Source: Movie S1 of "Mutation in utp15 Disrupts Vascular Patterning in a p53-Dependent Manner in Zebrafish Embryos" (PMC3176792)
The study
The authors use a forward genetic (ENU) screen in zebrafish to look for genes that influence vascular patterning. They compare a mutant line, LA1908, with wild-type siblings, partly by live confocal imaging of the trunk and tail vessels.

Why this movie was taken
It is the wild-type reference, covering the caudal (tail) region where the caudal vein plexus, a venous network, lies. The embryo carries Tg[kdrl:GFP], which marks endothelial cells, the cells lining blood vessels; the signal is shown in grey. Single panel, time-lapse confocal imaging from 25 to 28 hours post fertilization. Live embryos were anaesthetised and embedded on their side in agarose, and imaged with a 20x water objective; confocal z-stacks were generally shown as projections. Other vessels named in the paper for the trunk and tail are the dorsal aorta, posterior cardinal vein and intersegmental vessels. The frames carry no labels, clock or scale bar; the frame interval and scale are not given. Many frames are repeats (216 frames, about 44 distinct).

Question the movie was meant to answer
How do the endothelial cells of the tail vessels behave over this period in a wild-type embryo?

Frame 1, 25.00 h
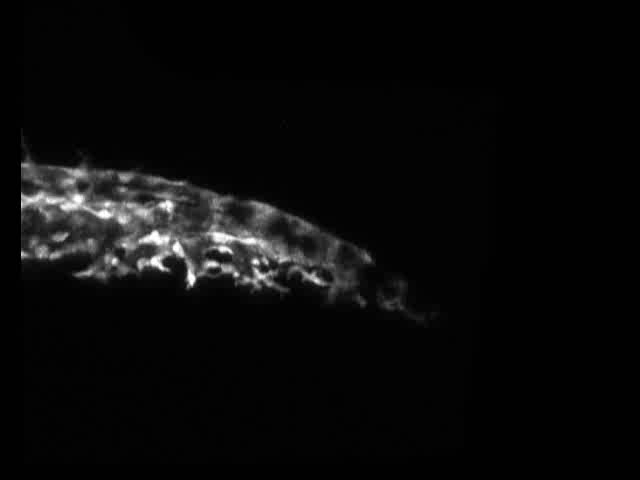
The tail's two axial vessels are being built side by side in different ways: a smooth-edged dorsal band, probably the dorsal aorta, and beneath it a vein just starting to become a network. kdrl:GFP fills endothelial cells, so the signal shows their shape and contacts but not blood flow, and the dark spaces may be lumens or simply tissue between cells. The dorsal band still holds bright strands and dark patches rather than one clear channel between two walls, so a continuous arterial tube is not yet evident. An intersegmental sprout rises from it at the trunkward edge of the view, with a stub just tailward. Along the ventral side, endothelial cells of the caudal vein look quite different: they are bright, branched and irregular, with pointed processes reaching ventrally and arches enclosing small dark gaps, as expected of a plexus being built by sprouting and joining.

In other zebrafish studies, venous cells here sprout and migrate ventrally from about 24 hours (PMC7518251), in a process that depends on BMP rather than VEGF-A signalling (PMC11711618), to form the caudal vein plexus, which carries returning blood and later houses blood stem cells. Toward the tail tip the signal is dimmer and broken into loose groups, so vessels there are probably still assembling.

The movie will show whether these ventral cells extend, connect and enclose spaces over three hours, setting the normal behaviour against which LA1908 mutants are compared.

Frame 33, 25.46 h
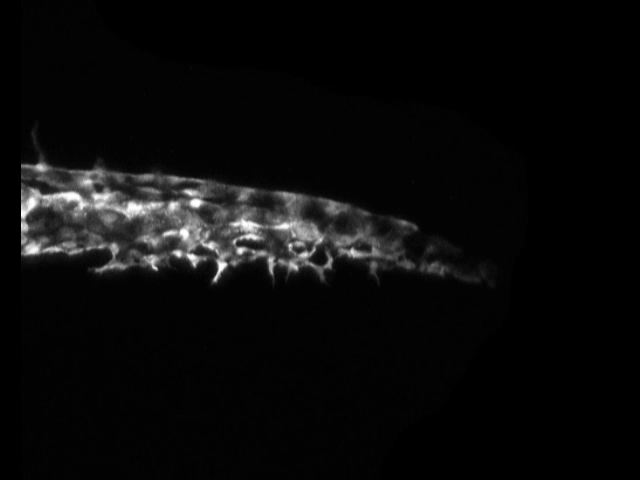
The caudal vein cells are now actively sprouting ventrally and remodelling their contacts. One cell's thick ventral process first bunches into a bright, rounded end, then draws out into a fine spike. Farther toward the tail tip, neighbouring cells send out similar spikes, one lengthening markedly just before this frame. Such thin extensions are probably actin-driven filopodia with which leading cells explore the ventral tissue, consistent with a response to BMP, though the signal itself is not visible.

Behind these leading tips, a tangle of processes has resolved into two clear rings, while a gap closer to the trunk has flattened almost shut. Cells are therefore joining and rearranging their links, and the loops are not yet fixed. The rings could surround islands of tissue or be developing lumens.

The artery keeps its smooth outline, and its intersegmental sprouts show little clear growth. The whole tail straightens and extends, carrying the vessels with it, so the caudal shift of these cells is not migration.

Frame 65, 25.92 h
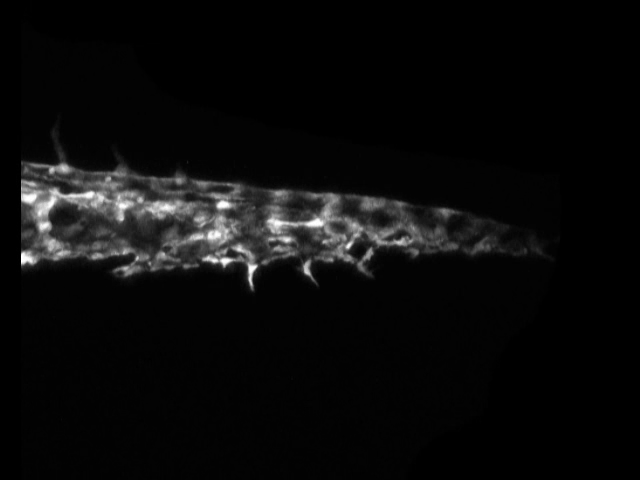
The caudal vein cells are now sorting their ventral extensions, keeping some and withdrawing others. The two most prominent spikes persist: the one nearer the trunk lengthens by about 25.7 h, then shortens slightly, while its neighbour changes from a thin process into a broad-based one angled toward the tail tip. A smaller spike beside it and another nearer the tip pull back. This probably reflects stabilisation of some protrusions by adhesion and actomyosin, with cell body following into the broadened base. Between the two spike bases, a thin strand now borders the plexus, perhaps a new contact between cells.

Of the two rings noted earlier, the smaller breaks up into a tangle within minutes while the larger survives, so these loops remain provisional. Above them, the elongated bright bar along the body axis, already dumbbell-like at the start, only sharpens at its ends; it may be one stretched cell or two neighbours overlapping, and it marks a quieter zone than the ventral edge.

Dorsally, the second intersegmental sprout has now lengthened, and a third stub has become clearer, suggesting that sprouting progresses from trunk to tail.

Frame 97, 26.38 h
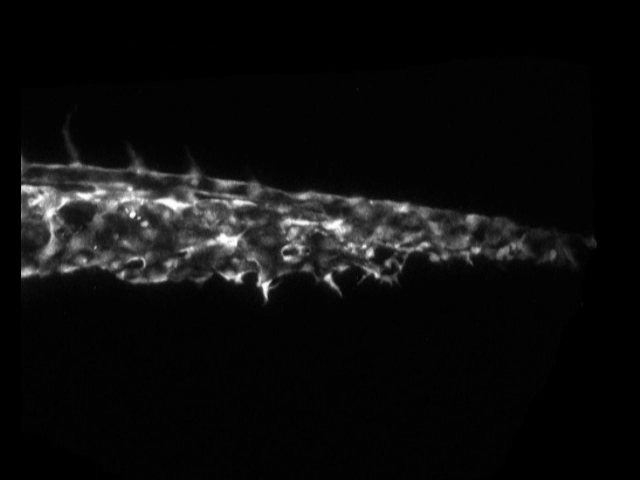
The caudal vein's leading edge now moves ventrally as a whole while its cells keep their spikes and branch. Measured from the artery's dorsal wall, the border between the spikes lies about 13-23% deeper at 26.38 h than at 25.92 h along most of the network, though not in one stretch nearer the tail tip; the arterial band does not widen, so a simple change of scale is unlikely, although a slight tail roll could add to it. The two main spikes persist with broad, triangular bases. The trunkward one lengthens slightly, then shortens and puts out a fine side process by 26.38 h, so its tip is probably still exploring. Farther tailward, a curved process sweeps around beside the surviving ring from about 26.15 h, then gives way to a cluster of short spikes and small gaps, probably filopodia touching and joining.

The tangle between the two main spikes tidies into a compact ring, and a ventral notch nearer the trunk now looks like a closed loop, consistent with sprout fusion. The dumbbell-shaped bar loses its bridge and regains it as two overlapping bright pieces, so it is probably neighbouring cells or shifts in depth.

Dorsally, the third intersegmental sprout lengthens and a fourth stub appears, supporting the trunk-to-tail sequence. The aorta's walls now flank a clearer dark interior, probably its lumen.

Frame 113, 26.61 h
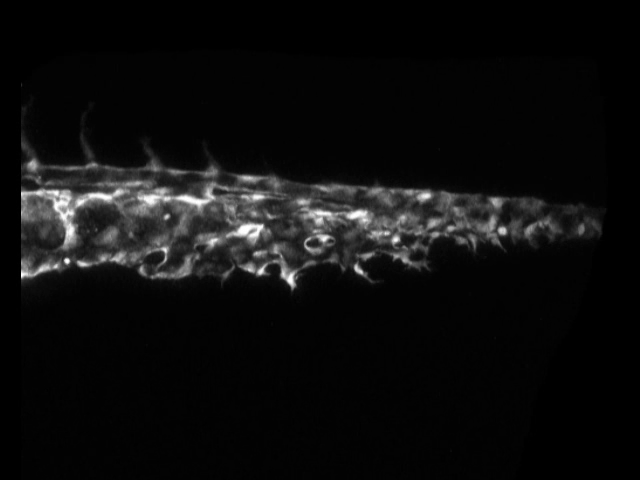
The caudal vein cells are turning exploratory spikes into the borders of future loops. The trunkward main spike stays long until about 26.49 h, then shortens and thickens into a broad triangle whose flank curves around a rounded gap. Its tailward neighbour bends its tip toward the tail, so that it now partly cups a dark space. The shortening probably reflects actomyosin pulling as the cell body follows its protrusion, while the bend may be a search for a fusion partner; no closure is visible yet. A new slender spike appears trunkward of these two, so sprouting continues.

Behind this front, the compact ring sharpens into two compartments separated by a thin partition, and a bright cell cluster nearby opens a small hole. The closed loop nearer the trunk also widens. Some gaps are therefore being kept and enlarged, though GFP alone cannot tell lumen from enclosed tissue.

The straightening tail carries a taller, more trunkward intersegmental sprout into view by about 26.5 h. It is now first in line from the trunk, and those described earlier become the second to fifth. They lengthen only slightly and mostly ride tailward.

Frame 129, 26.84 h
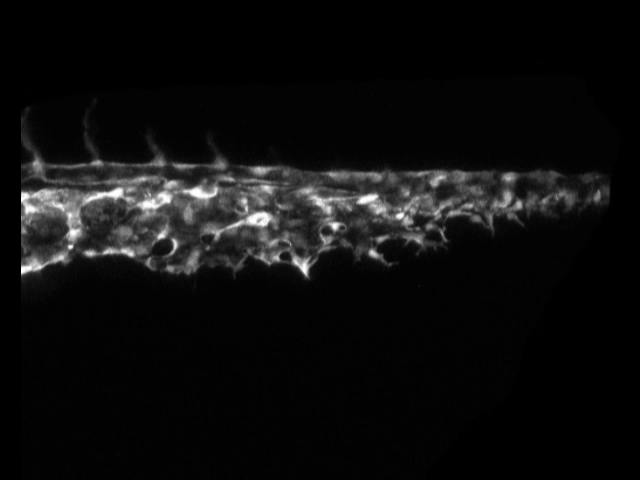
The caudal vein's sprouting front has now closed a loop. The rounded gap beside the trunkward main spike is still open ventrally at 26.72 h, but by 26.84 h a strand runs beneath it to the neighbouring cells, with a second small arch above. This was probably a filopodial contact that became a junction, and it took minutes after a long period of probing. Because this gap began outside the front, it more likely holds an island of tissue than a lumen, though overlapping cells in the projection could mimic closure. The tailward spike shortens and still only cups its space.

Deeper in the plexus, the bright cell cluster with the hole stretches a long process trunkward, reaching a small gap there and perhaps linking two loops. The loop nearest the trunk rounds up, while the two-chambered ring keeps its partition but its larger chamber shrinks, so loops are still being individually resized. The intersegmental sprouts scarcely grow.

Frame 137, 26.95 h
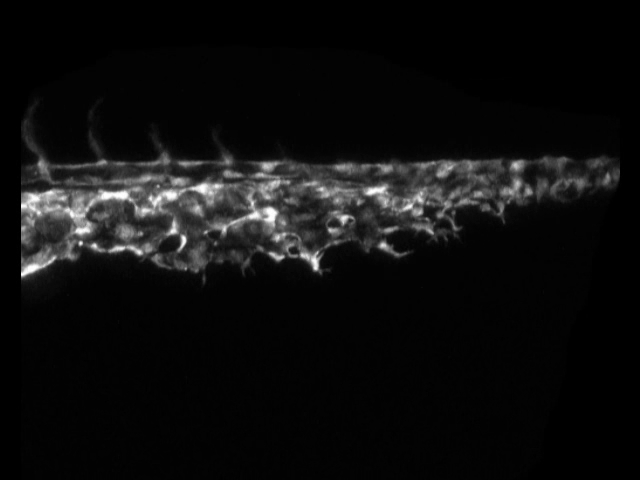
The caudal vein's newly closed loop is holding while the leading cells beside it resume probing. The loop keeps a complete, now more even border and becomes slightly smaller, which favours a real junction over a chance overlap of cells, though the projection cannot settle it. Tailward of the loop, the main spike's sharp point becomes a blunt end bearing fine side processes, probably new filopodia testing fresh directions. The next spike re-extends and hooks toward the tail, cupping its space further, but the gap to the facing cells is still open. Nearer the trunk, a fine process now reaches ventrally, so exploration continues along much of the front.

Deeper in the plexus, the bright cluster's small hole narrows to a notch, and the two-chambered ring flattens but keeps its partition, so small gaps can still shrink.

Dorsally, the most tailward intersegmental stub, now fifth in line, becomes clearer, so the youngest sprout of the sequence is persisting.

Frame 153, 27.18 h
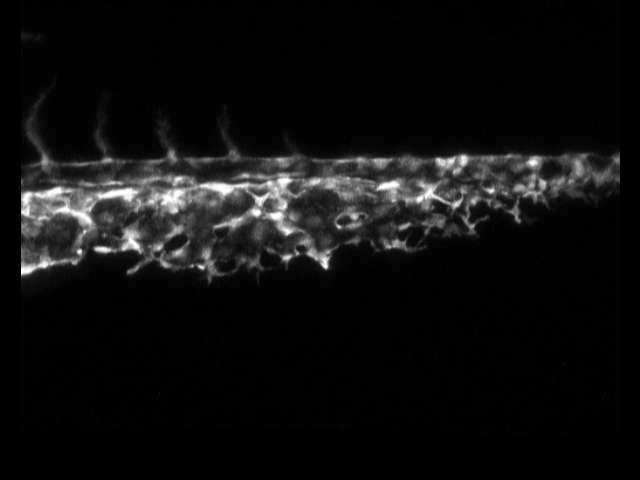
The caudal vein cells are now closing loops at several places along their ventral front, so probing is giving way to joining. The hooked spike's gap, still open at 26.95 h, has a complete ventral border by 27.07 h and keeps it, with a thin strand dividing the space inside; probably the spike met the facing cells and the contact was kept. Nearer the trunk, fine processes that had reached ventrally now rim a new gap, and beside it a second is almost enclosed. A fresh sprout extends trunkward of these, so the front keeps recruiting cells, and tailward neighbours put out branched spikes. The main spike loses its side processes and ends as a short point, while the older loop beside it persists, smaller.

Deeper, the bright cluster appears as a many-armed junction bordering several gaps, though an abrupt overall shift at 27.07 h suggests a changed imaging depth. The two-chambered ring keeps its partition.

Dorsally, the fourth intersegmental sprout looks longer and the fifth clearer, with the same caution.

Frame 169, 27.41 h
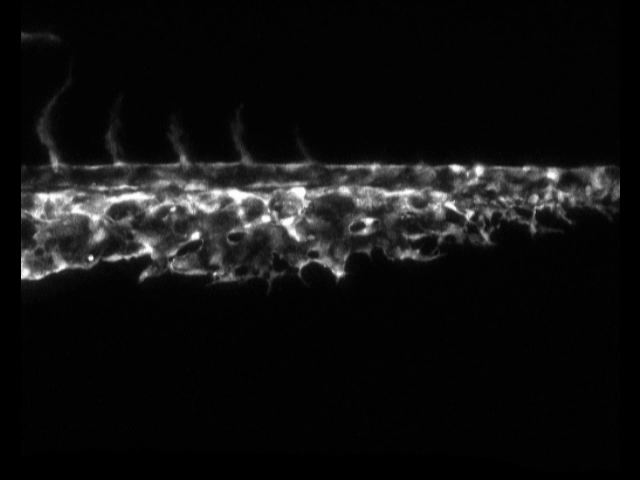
The caudal vein cells are consolidating some ventral borders while their neighbours keep probing. Nearer the trunk, one spike withdraws by 27.30 h, leaving a smoother edge, and the gap above it shrinks to a small hole, probably as cells spread across it. The next spike still points ventrally, and its adjoining gap becomes irregular. Beside the main spike, a curved process now cups a rounded space still open ventrally, perhaps a loop about to form. The hooked spike's closed gap flattens as its border extends a fine process tailward, so closure there was not a final shape.

Deeper, the many-armed junction loses its cross shape and rounded outlines appear around it by 27.41 h, though depth may contribute. Its trunkward gap rounds into a clear ring, its neighbour narrows to a slit, and the two-chambered ring persists.

Dorsally, the first and fifth intersegmental sprouts lengthen. A faint dorsal strand coming into view from the trunk may be the forming dorsal longitudinal vessel, partly carried in by tail movement.

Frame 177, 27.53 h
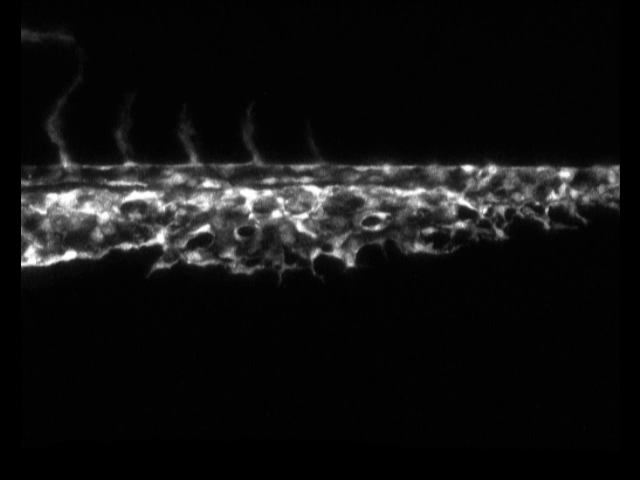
The first intersegmental sprout now appears to reach the dorsal strand, while caudal vein cells sharpen the borders of deeper openings. At 27.41 h a gap separated the sprout's faint tip from the strand; by 27.53 h a thin curve nearly bridges it, probably a tip cell contacting its trunkward neighbour. This strengthens the reading of the strand as the forming dorsal longitudinal vessel. The other sprouts mostly ride tailward.

In the plexus, two openings gain rounder, clearer outlines. The ring that contained a bright partition now surrounds a single dark oval, perhaps because a cell process withdrew, although the hazier interior suggests a depth change may contribute.

Along the front, trunkward cells form a brighter, more continuous ventral border, likely a consolidating vessel edge. The next spike tapers to a fine point, so probing persists there. The main spike becomes shorter and blunter, and the process beside it still cups its space without a convincing closure.

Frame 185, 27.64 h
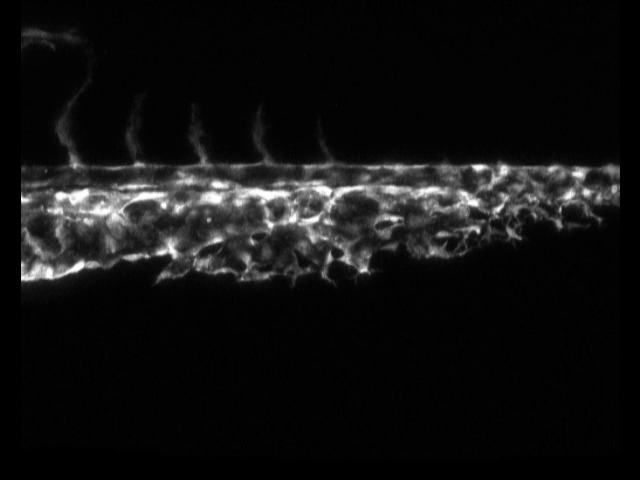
The caudal vein's leading cells seem to be closing another loop. The process beside the main spike now seems to meet its tailward neighbour through a fine strand, nearly enclosing the space it had cupped; this is a tentative closure. Trunkward and tailward alike, the ventral border lies mostly 6-10% farther from the artery than at 27.53 h, but this only restores about the depth it had at 27.41 h. A brief roll of the tail or change of imaging depth therefore explains the shift better than migration of the whole front in one step.

Larger dark spaces with thin, curved edges appear in the trunkward interior at the same moment, so they cannot be read safely as loops merging into wider venous channels, and GFP does not show flow. The smooth trunkward border itself stays continuous. Deeper, one round opening narrows to a slit, so individual gaps still change differently.

Dorsally, the first intersegmental sprout keeps its thin link to the dorsal strand, supporting a real contact. The fifth looks clearer and slightly longer.

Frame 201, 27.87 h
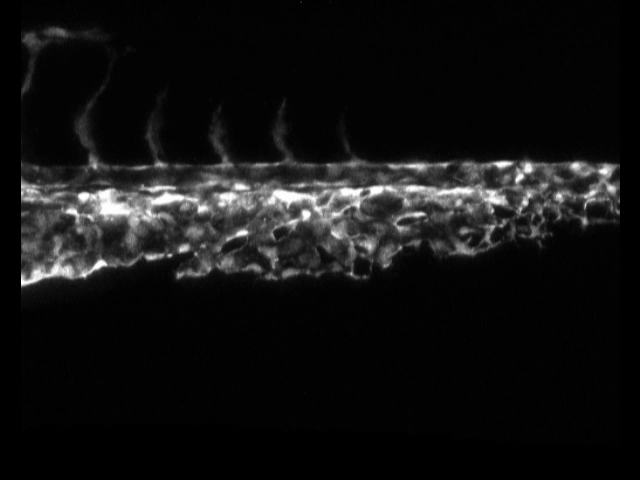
The caudal vein's leading cells are withdrawing spikes and keeping joined edges. The main spike and the slender one trunkward of it blunt by 27.76 h, leaving a flatter, more continuous ventral border, probably as actin-driven probing gives way to junction-supported edges. Beside the main spike, the space tentatively closed at 27.64 h now has a complete border and narrows into a small, angular gap by 27.87 h, so that closure has strengthened. Tailward neighbours still bear fine processes, so the front is not synchronised.

In the trunkward interior, the large dark spaces lose their crisp edges and fill with mottled signal, probably a change in imaged depth rather than channels closing.

Dorsally, the first intersegmental sprout now forks at its tip, one fine branch pointing tailward, as expected of a cell joining the dorsal longitudinal vessel. A more trunkward intersegmental vessel carried into view connects to the dorsal strand, strongly supporting that identity.

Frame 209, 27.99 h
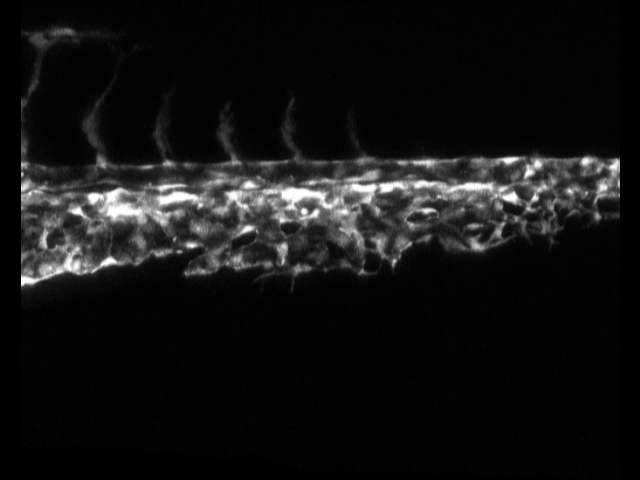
The caudal vein's front has resumed sprouting from an edge that had just smoothed, so withdrawing spikes and keeping a joined border was a pause rather than an end. By 27.99 h, at least two fine processes project ventrally from the flattened border, one straight down and one slanting trunkward. They appear in a single step, as expected of fast actin-driven filopodia. Just tailward, the small angular gap keeps its complete border, supporting a lasting junction, while the cell beside it sharpens from a blunt end into a point.

Deeper, the slit-like opening persists and widens slightly, but the large dark oval near the artery loses its outline. Curved edges also reappear in the trunkward interior, so depth probably contributes to both changes.

The intersegmental sprouts and dorsal strand mainly ride tailward. Over three hours, then, these wild-type venous cells repeatedly probe, retract and join, building a plexus whose ventral edge is still active at 28 h.

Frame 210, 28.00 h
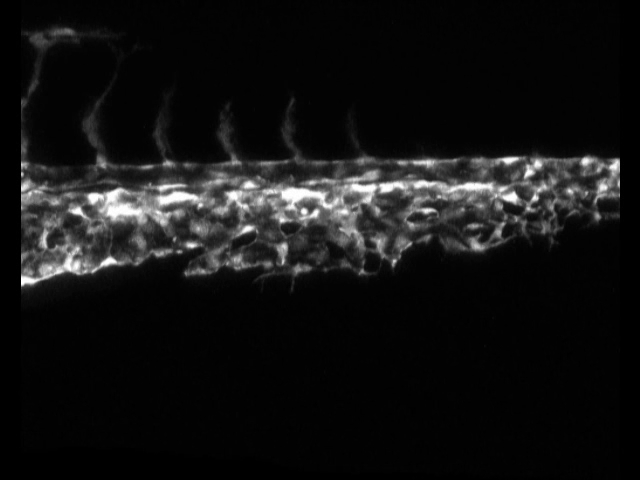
The tail vessels show no change between these two frames: the fine ventral filopodia, the closed loop beside them, the intersegmental sprouts and the dorsal strand all match. This is almost certainly a repeat of the same recorded time point, so it does not mean the venous cells have come to rest, and it cannot tell us whether the newest filopodia will persist or pull back.

The movie therefore ends with the caudal vein plexus still under construction. Its cells are joined around many small openings, while some along the ventral edge continue to probe. The intersegmental vessels remain graded in age, linked to the dorsal strand near the trunk and only short stubs toward the tail tip. Whether blood already flows through any of these channels remains unknown, because kdrl:GFP marks only the endothelial cells.

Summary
The tail builds artery and vein side by side in different ways. The dorsal aorta keeps a smooth outline while its interior clears between two walls in trunk-to-tail order, and it sends up intersegmental sprouts in the same order. The caudal vein cells below form a network by sprouting ventrally and joining. At 25.00 h they are already branched and pointed. Between 25.9 and 26.4 h their leading edge moves ventrally along most of its length. By 28.0 h it lies roughly 20-30% farther from the artery's dorsal wall along most of the plexus than at 25.9 h, and about 40-60% farther near the tail tip. From about 26.84 to 27.18 h several gaps along the front gain complete borders, probably through contacts maturing into junctions. Main spikes blunt by 27.76 h, leaving a flatter joined edge, but fine processes project again by 27.99 h. An intersegmental sprout that entered view at about 26.5 h, first in line from then on, appears to contact the forming dorsal longitudinal vessel at about 27.5 h and forks at its tip by 27.87 h.

In other studies this venous sprouting depends on BMP rather than VEGF-A, and losing a BMP receptor spares the intersegmental arteries (PMC11711618); this movie does not show the signal. The straightening tail carries all these vessels along, and some changes, such as a brief shallowing at 27.53 h, probably reflect tail roll or imaging depth.

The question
Wild-type caudal vein endothelial cells extend ventral processes, withdraw some, join others into loops and advance ventrally together, producing a plexus that is still sprouting at 28 h. The artery matures without such branching while its intersegmental sprouts lengthen.

The movie answers the question partly. Protrusion and branching are clear at 25.00 and 26.38 h, enclosed gaps at 27.18 h, and renewed ventral processes beside a joined edge at 28.00 h. The front's ventral shift is consistent with migration, but individual cells and nuclei cannot be followed, so migration and division of single cells stay unproven. Also uncertain are true fusion, because projections can overlap cells, and lumens or flow. One embryo cannot show normal variation. In the companion LA1908 movie the ventral border stays mostly smooth with few, short sprouts while intersegmental sprouts still rise, which fits a mainly venous defect, but the two movies are single examples.

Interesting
1. A smooth trunkward venous border meets the sprouting plexus at a notch with a sprout pointing toward the trunk, from 25.00 h onward. Relative to the intersegmental sprouts this boundary moves trunkward by nearly one sprout spacing, mainly when a new sprout appears at 27.07 h. The plexus may be recruiting neighbouring vein cells, or a pro-sprouting signal may be spreading. I am fairly sure of the boundary and moderately sure of its shift, but unsure of the cause. A BMP reporter with kdrl imaging and local BMP inhibition would test it.

2. Younger intersegmental sprouts catch up with older ones. Counting from the trunk in the later frames, the fourth goes from a bump at 25.00 h to about the height of the third at 28.00 h and nearly that of the second, while only the first has reached the dorsal strand. Growth could slow at a tissue level such as the horizontal myoseptum, or tailward sprouts may simply rise faster. My confidence is moderate for the catch-up and low for the cause, since faint tips may be missed. A muscle or myoseptum marker with measured tip heights would test this.

3. Several small gaps enclosed by venous cells narrow after closing (26.95-27.87 h), though the trunkward loop first widened. In other work such gaps are counted as spaces without vessel (PMC7518251), so narrowing may mean cells spreading over tissue rather than lumens collapsing. Confidence is low to moderate because depth varied. Membrane and junction reporters with tracer injection would distinguish these.

